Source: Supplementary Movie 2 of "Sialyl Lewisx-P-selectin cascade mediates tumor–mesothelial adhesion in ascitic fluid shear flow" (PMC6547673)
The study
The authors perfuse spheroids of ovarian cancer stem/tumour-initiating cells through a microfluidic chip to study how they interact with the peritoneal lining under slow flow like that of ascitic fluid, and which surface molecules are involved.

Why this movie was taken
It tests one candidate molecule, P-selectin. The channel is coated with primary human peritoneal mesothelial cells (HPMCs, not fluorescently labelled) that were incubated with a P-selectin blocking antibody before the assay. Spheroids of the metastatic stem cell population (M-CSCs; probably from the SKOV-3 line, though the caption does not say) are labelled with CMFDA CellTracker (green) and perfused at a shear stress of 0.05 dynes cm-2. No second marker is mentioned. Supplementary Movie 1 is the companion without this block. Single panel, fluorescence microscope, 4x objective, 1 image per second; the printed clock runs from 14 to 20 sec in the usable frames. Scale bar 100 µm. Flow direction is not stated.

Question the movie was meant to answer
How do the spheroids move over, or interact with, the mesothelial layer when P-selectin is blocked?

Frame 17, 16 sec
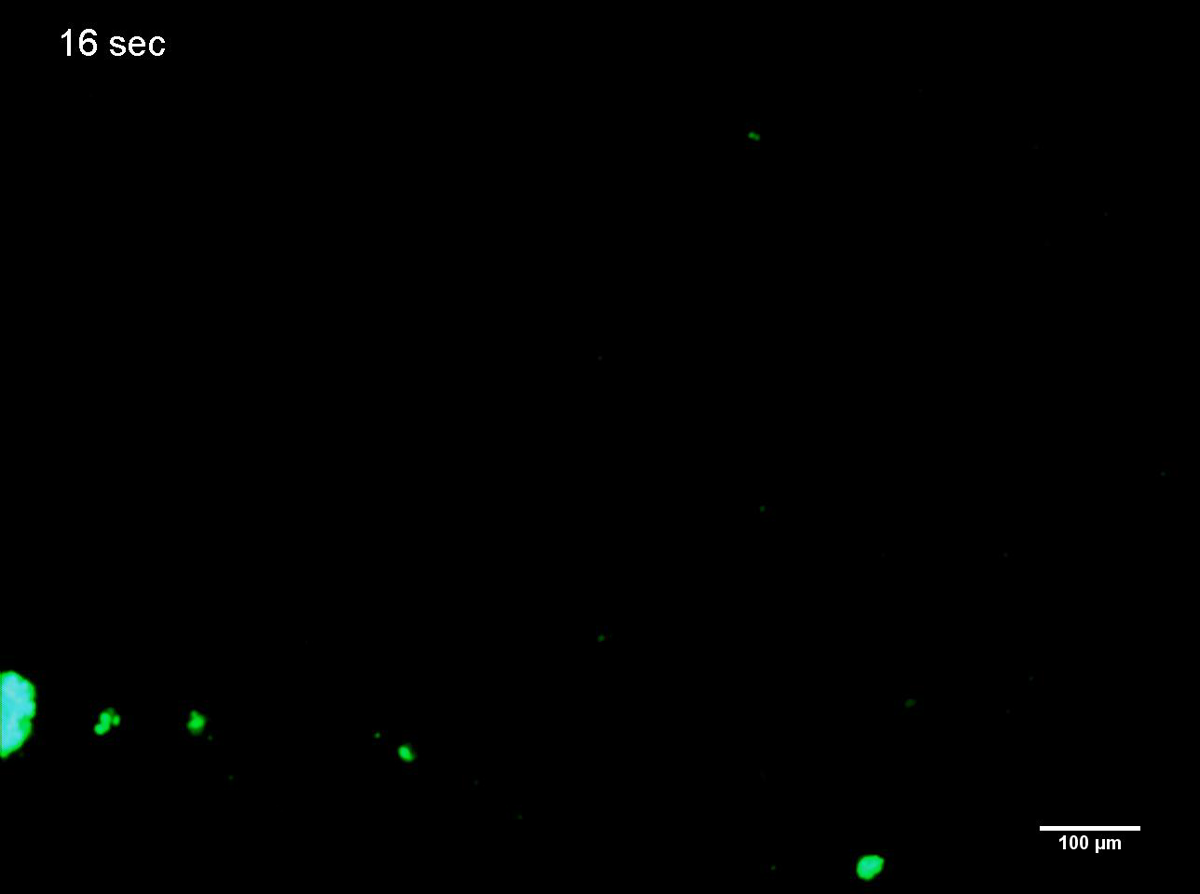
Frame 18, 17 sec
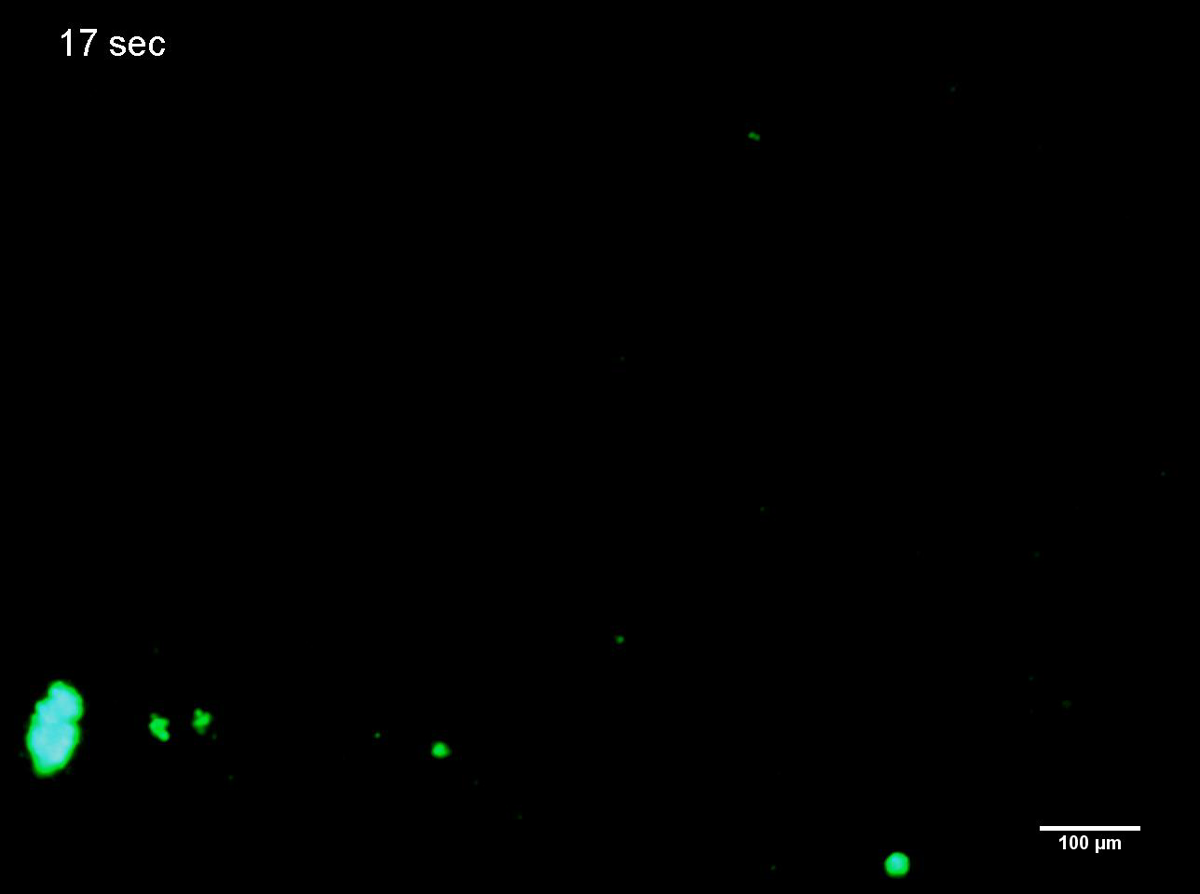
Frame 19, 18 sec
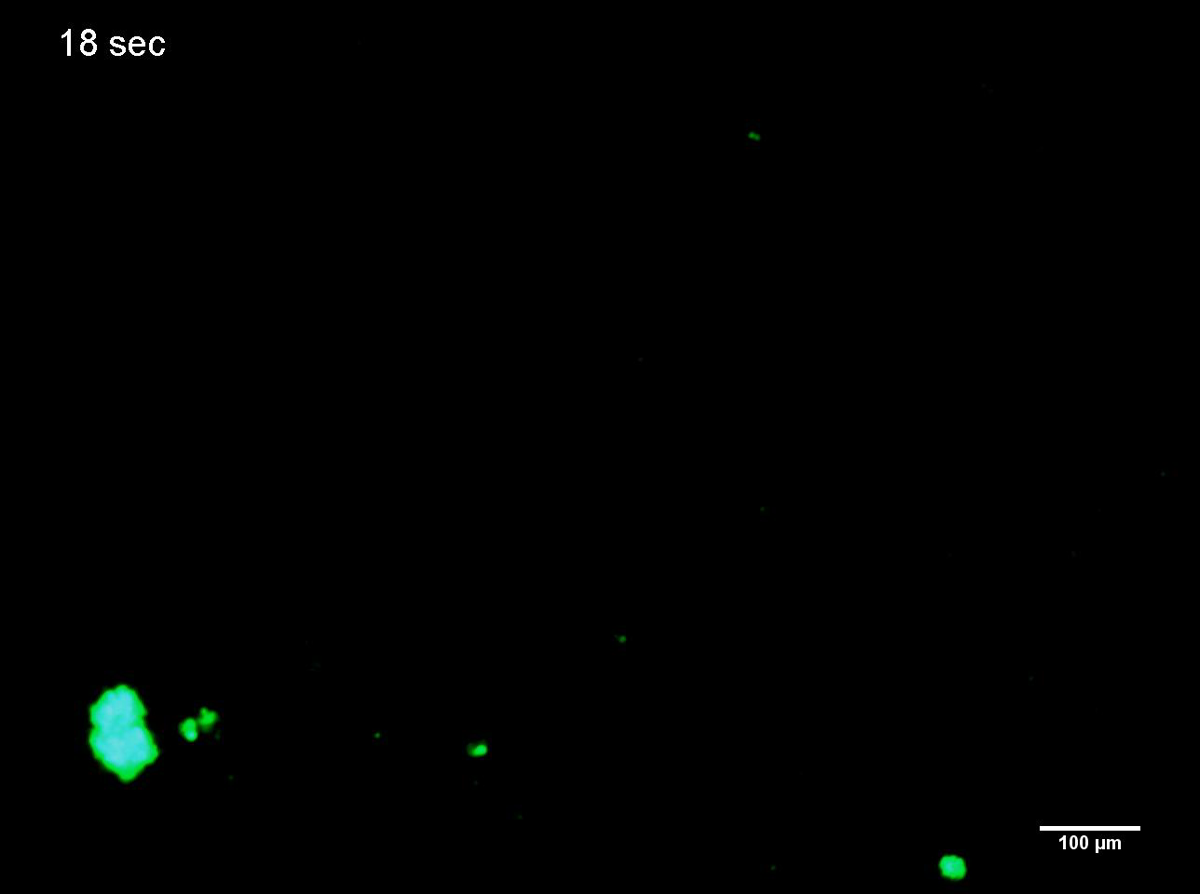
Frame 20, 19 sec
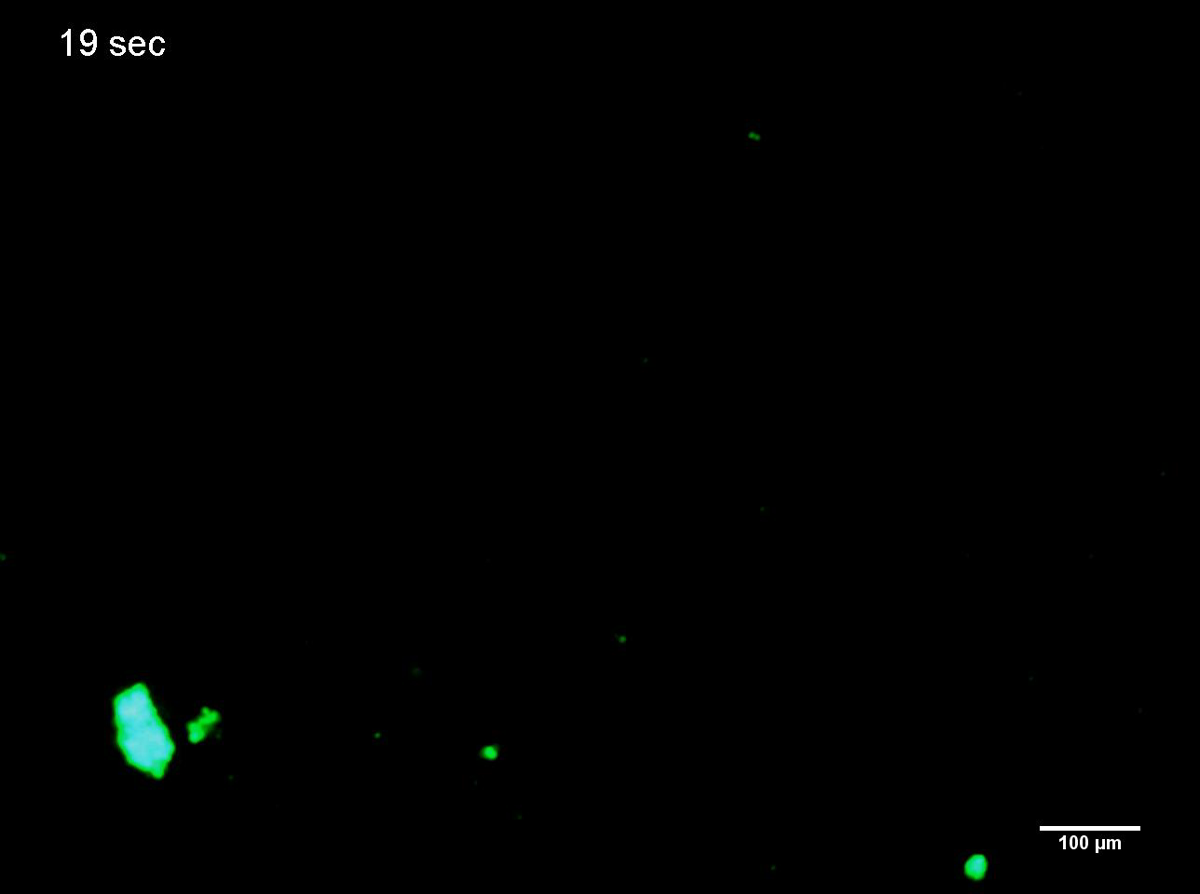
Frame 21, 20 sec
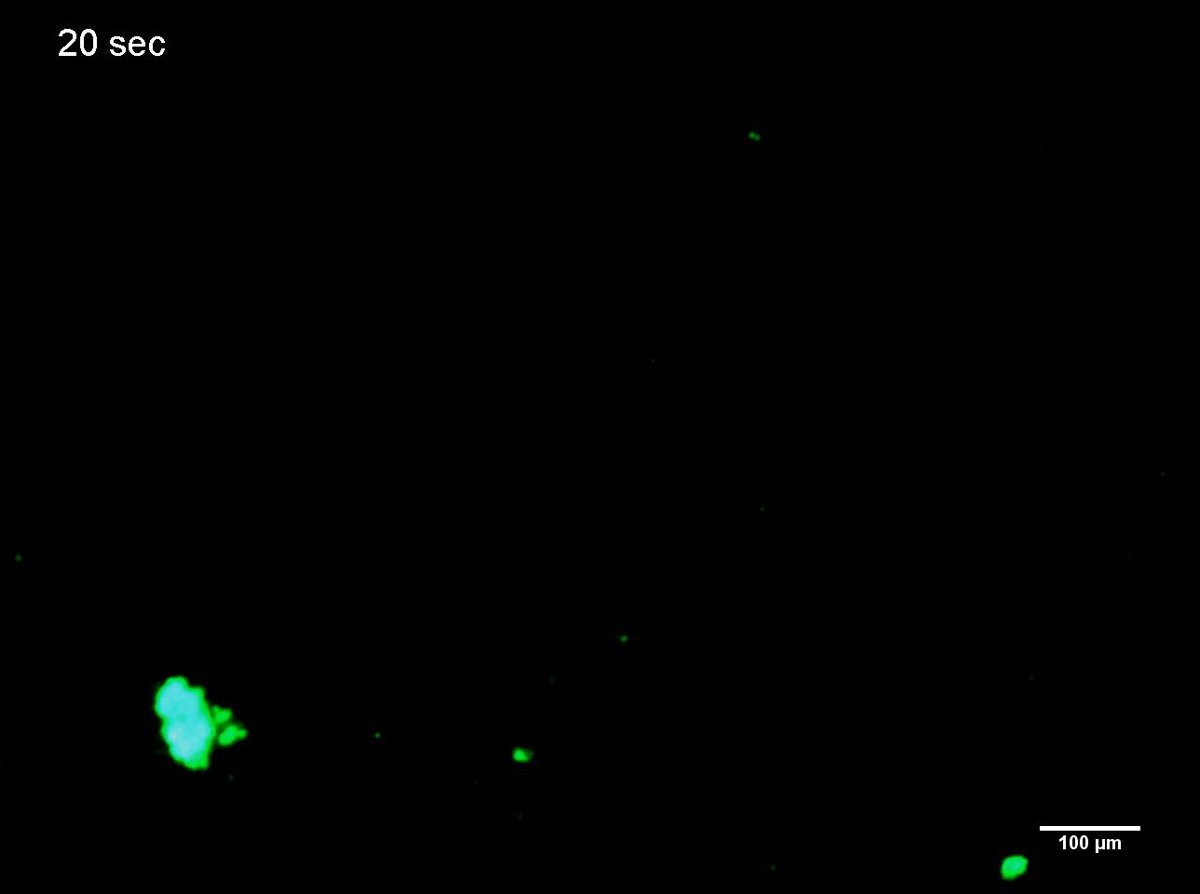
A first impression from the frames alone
The spheroid may sweep up a mesothelium-bound cluster and carry it away. At 20 sec the spheroid reaches the slow cluster, and their outlines touch or overlap. My notes on the later file frames, which are not on this sheet, record no body left where the slow cluster had been. They also record a blurred body at the spheroid's rear at 25 sec and at its front at 28-29 sec. A turning spheroid that has bound the cluster would carry it round like this. If so, tumour-tumour adhesion would win over the cluster's weak hold on the mesothelium, so passing spheroids could collect small clusters and grow while drifting. Pickup is inferred, because identity is lost during the overlap; the cluster could also detach and lift out of focus.

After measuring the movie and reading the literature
Rolling tumour spheroid sometimes picks up a cluster
In one movie a spheroid rolling over the peritoneal cell layer clearly ran into a small stationary tumour clump and carried it away, and in this movie another probably did, but two of the four small clumps or cells that were touched were left behind.

Spheroids rolling over mesothelium carried off 2 of the 3 small clusters they touched in two movies: 1 clearly (Movie 1), 1 probably (this movie). Whether a bond holds them, and whether the cluster was bound to mesothelium, cannot be tested here: one colour, no side view, unlabelled layer.

In this movie a slow cluster (S) creeps at 4-9 um per second and a spheroid about 70 by 95 um catches up. The first reader missed that a second, faster cluster, A, reaches S just before, and that both meet the spheroid at clock 20 s. Summed brightness separates them: S 46-51k, A about 75k. The body ahead at 22-23 s, and the sharp body behind at 28-29 s, have A's brightness, so A was overrun and released. S is not found alone: at 25 s its path is empty to 24 grey levels, while dim debris remains detectable. An out-of-focus body appears at the spheroid's rear at 25 s and its front at 28-29 s. Reading it as S carried round one turn is an inference from distance rolled. Against it, the front body is 7-17% brighter than S and nearly separate from the spheroid at the last frame.

Movie 1, without the block, is stronger. A stationary cluster is struck at frames 5-6, its site empties, and spheroid plus cluster add up (56-64k + 18k, then 76-78k). It stays with the spheroid for about 18 frames and more than 350 um. It swings from front to rear; full turns are suggested by eye but the tracked marker does not measure them. Total brightness of the group drifts down by several per cent.

Negatives: 2 of 2 specks overrun were left in place, and a fixed cell on P-selectin-Fc in Movie 4 was not removed by one touching and one close pass. Movie 3 has no encounter. With one event per condition, no effect of P-selectin block can be claimed, nor that tumour-tumour adhesion beats a mesothelial hold.

The paper scores rolling and adhesion to the lining; I found no pickup in the passages read, Figs 2-3 or keyword-searched supplements. Other figures were not opened. The nearest opened paper, PMC8358442, shows spheroid coalescence and cell uptake in suspension over hours. What is left is pickup from a surface, in flow, within seconds: a new case of a known kind. Two-colour, unsaturated side-view imaging with encounter counts, with and without cadherin or CD44 block, would decide it.

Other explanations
1. S left behind under the spheroid (<3%): no remnant at frame 26 while dimmer specks stay visible.
2. S joined A (about 5%): A's sum is 75k before and 65-74k after.
3. S detached and lifted or washed away, and the rear and front blurs are something else (about 13%): identity is lost in the overlap, the front body is almost separate at frame 30 and somewhat brighter than S. Against: free bodies move 76-155 px/frame, and none was seen where one arriving in front at frame 29 should have been at frames 26-27.
4. The blurs are a protrusion of the spheroid itself (about 9%): no comparable rear or front body at frames 17-19, but only about 0.6 turn was visible before contact.
5. Trapping or hydrodynamic entrainment without adhesion: a mechanism within 'carried', not excluded in Movie 2. Less likely in Movie 1, where the cluster stays with the spheroid for about 18 frames, though it also lies between two neighbouring spheroids there.

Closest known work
Nearest, opened by keyword: PMC8358442: ovarian spheroids in suspension take in single cells and coalesce within 24 h when 'moruloid', not when mature. Same: spheroids grow by taking up tumour cells. Left as new: pickup from a surface, under flow, within seconds, in 1 clear and 1 probable event.
PMC12880548 (opened by keyword): ovarian cells aggregate with mesothelial cells within 2 h in mouse ascites. Differs: mixed aggregates, not pickup from a surface.
PMC3553003 (opened by keyword): breast cancer aggregates and E-selectin rolling. Differs: aggregates form in culture, not while rolling.
PMC7463917 (opened by keyword): selectin review; no pickup in the passages returned.
PMC4928115 (abstract only): tether breaking gives rolling neutrophils a forward jump; only loosely related.

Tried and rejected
First idea, that the cluster left behind at frames 27-30 refutes pickup of S: rejected, because its brightness is that of A; it does count against pickup at every contact. Free overtaking cell as the front body: not supported by back-tracing. Negatives that stand: specks in Movie 2 (377,735) and Movie 1 (x 1040-1060) overrun and left behind; fixed cell in Movie 4 not removed. Centroid-speed comparison was not used: bodies merge and displacement per frame varies. Automatic rotation tracking in Movie 1 lost its marker in several frames, so 'two turns' from the first draft is withdrawn as a measurement.

